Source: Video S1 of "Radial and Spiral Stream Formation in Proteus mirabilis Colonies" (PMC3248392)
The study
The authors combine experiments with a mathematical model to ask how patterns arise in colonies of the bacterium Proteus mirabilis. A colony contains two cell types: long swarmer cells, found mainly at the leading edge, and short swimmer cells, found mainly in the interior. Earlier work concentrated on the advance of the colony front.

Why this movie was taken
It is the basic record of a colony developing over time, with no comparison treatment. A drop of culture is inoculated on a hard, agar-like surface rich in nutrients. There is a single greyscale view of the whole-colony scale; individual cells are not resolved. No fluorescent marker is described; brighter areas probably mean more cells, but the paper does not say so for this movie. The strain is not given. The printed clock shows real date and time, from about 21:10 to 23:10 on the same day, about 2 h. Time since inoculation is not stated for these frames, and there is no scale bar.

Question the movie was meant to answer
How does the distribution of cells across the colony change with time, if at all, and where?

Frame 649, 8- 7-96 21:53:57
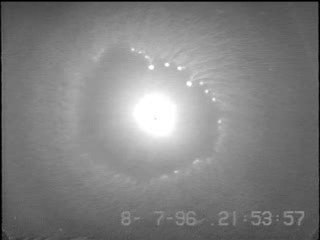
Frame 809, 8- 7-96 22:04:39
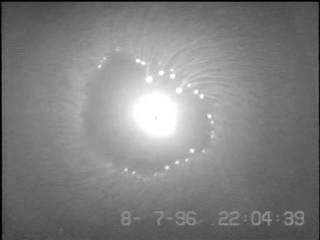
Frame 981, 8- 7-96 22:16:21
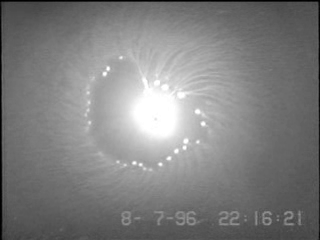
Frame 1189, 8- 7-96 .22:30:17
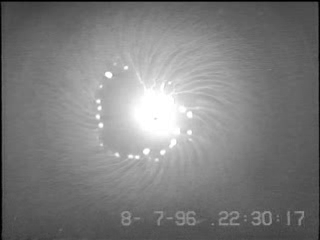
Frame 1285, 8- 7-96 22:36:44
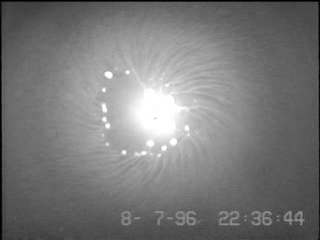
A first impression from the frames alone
The whole interior winds inward with one handedness, and its sign fits right-curving swimmers on a lower solid boundary. Seen: streams start almost radial near 21:41, are clearly curved by 22:04, and form a spiral field by 22:30-23:10. Aggregates on all sides shift counterclockwise as viewed while moving inward, including sectors that started much later. Inference: a cell that climbs toward the centre and steadily veers to its own right is displaced counterclockwise. Right-veering runs are clockwise circles as viewed, the sense reported for E. coli near a solid surface and opposite to that at a liquid-air interface (PMC4438609, cited in my summary). A colony-scale spiral could therefore come from single-cell flagellar chirality combined with chemotaxis, and would indicate that cells swim along the lower, agar-side boundary. Caveats: the camera side is not stated, P. mirabilis may differ from E. coli, and a rotating fluid film could also bend streams.

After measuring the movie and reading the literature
Bacterial streams spiral inward in one shared direction
In this one Proteus colony, all 42 bright clumps tracked inward from the ring also drifted counterclockwise, and the streams feeding them form one spiral; the source paper already reports this and explains it by single cells that swim curving to the right next to the agar.

What this movie cannot test comes first: it shows one colony, no single cells, no beads, no inverted plate and no stated camera side. It can show handedness, but not its cause.

The handedness is real. Bright aggregates form in a ring around the inoculation site and travel toward it. All 42 tracks that start on the ring and move inward drift counterclockwise, with a median departure of 23 degrees from the straight path. In the wider set of inward tracks it is 55 of 55, in all eight sectors. Among all 71 tracks 3 go clockwise, none of which moves inward appreciably, and 4 of the 55 are almost straight. The image is steady, and small errors in the centre lose at most three tracks or so.

The streams feeding the aggregates agree. By frame 1501 all twelve sectors tilt the same way by 22-47 degrees, with a method that recovers synthetic spirals. A broader ring gives the opposite sign in one sector, where a large aggregate sits inside it, and early frames are too faint to show one sign everywhere. The first reader's statement that streams begin almost radial is only partly right: two sectors do go from about 10 to above 30 degrees, while the upper right is already near 30, a value that video texture may favour. Outer streams stay almost in place, which argues against the whole film turning, though swirling inward flow remains possible.

The proposed mechanism fits the sign: a cell that climbs inward and veers right is carried counterclockwise (inference), and E. coli circles clockwise near a solid wall but the other way at an air interface.

This is the source paper's headline result. It states that spirals always wind counterclockwise from above and attributes this to a swimming bias near the surface. Its simulations give straight radial streams without the bias and spirals with it. It predicts a drift angle of about 13-40 degrees off the gradient, a range that holds the measured 23 degrees, though that is weak support. It states that inverted plates reverse the handedness, one of the tests the first reader asked for, without a figure that I could find. The authors themselves list single-cell Proteus behaviour and changed viscosity as future work.

Verdict: seen, correctly interpreted as far as it can be checked, and already in the source paper. Only the measured angles are added.

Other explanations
1. Fluid film rotating as a whole. Against: outer stream positions shift only 0.15-0.34 deg per about 12 min. For: there is a small counterclockwise drift, 0.81 deg at R 55. Inward swirling flow along fixed streams is not excluded without beads; the paper names forces on the slime fluid as a possibility and hydrodynamic coupling at high density. About 0.08.
2. Wrong centre, drift or lens distortion. Against: drift within 0.3 px, sign survives 4-6 px centre shifts. Under 0.02.
3. Random handedness in each colony. Not testable on one movie; the paper's constant handedness and inverted-plate reversal speak against it. About 0.02.
4. Swimming along the air interface. E. coli circles the opposite way there, the wrong sign if the view is from above; depends on the unstated camera side. About 0.04.
5. Horizontal video texture mimicking tilt. Affects weak early sectors; cannot give one sign in 12 sectors or bend tracks.

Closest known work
PMC3248392 (source, opened; most text and Figs 1, 3-8): same movie, handedness and mechanism, plus the inverted-plate statement and a predicted drift angle. Left as new: only a measured deflection (median 23 deg) and stream tilt (22-47 deg) for the real colony.
PMC4438609 (opened, passages): E. coli clockwise near a solid wall, counterclockwise at a liquid-air interface; single-cell simulation, no colony spiral.
PMC5822344 (abstract only): E. coli counterclockwise at an air-liquid interface; microcolonies there show no preferred sense.
PMC13078776 (abstract only): clockwise surface swimming affects chemotaxis of E. coli in lanes; no colony pattern.

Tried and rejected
Camera drift. Wrong centre. A bright line at the top frame edge gave about 90 false tracks in a check, removed in a check. Fragmented tracks inflating the count: linking gives 52 of 55. Whole-field rotation. Early tilt from one broad ring was confounded by horizontal texture and re-measured in checks. Image file e001 is only a unit symbol.

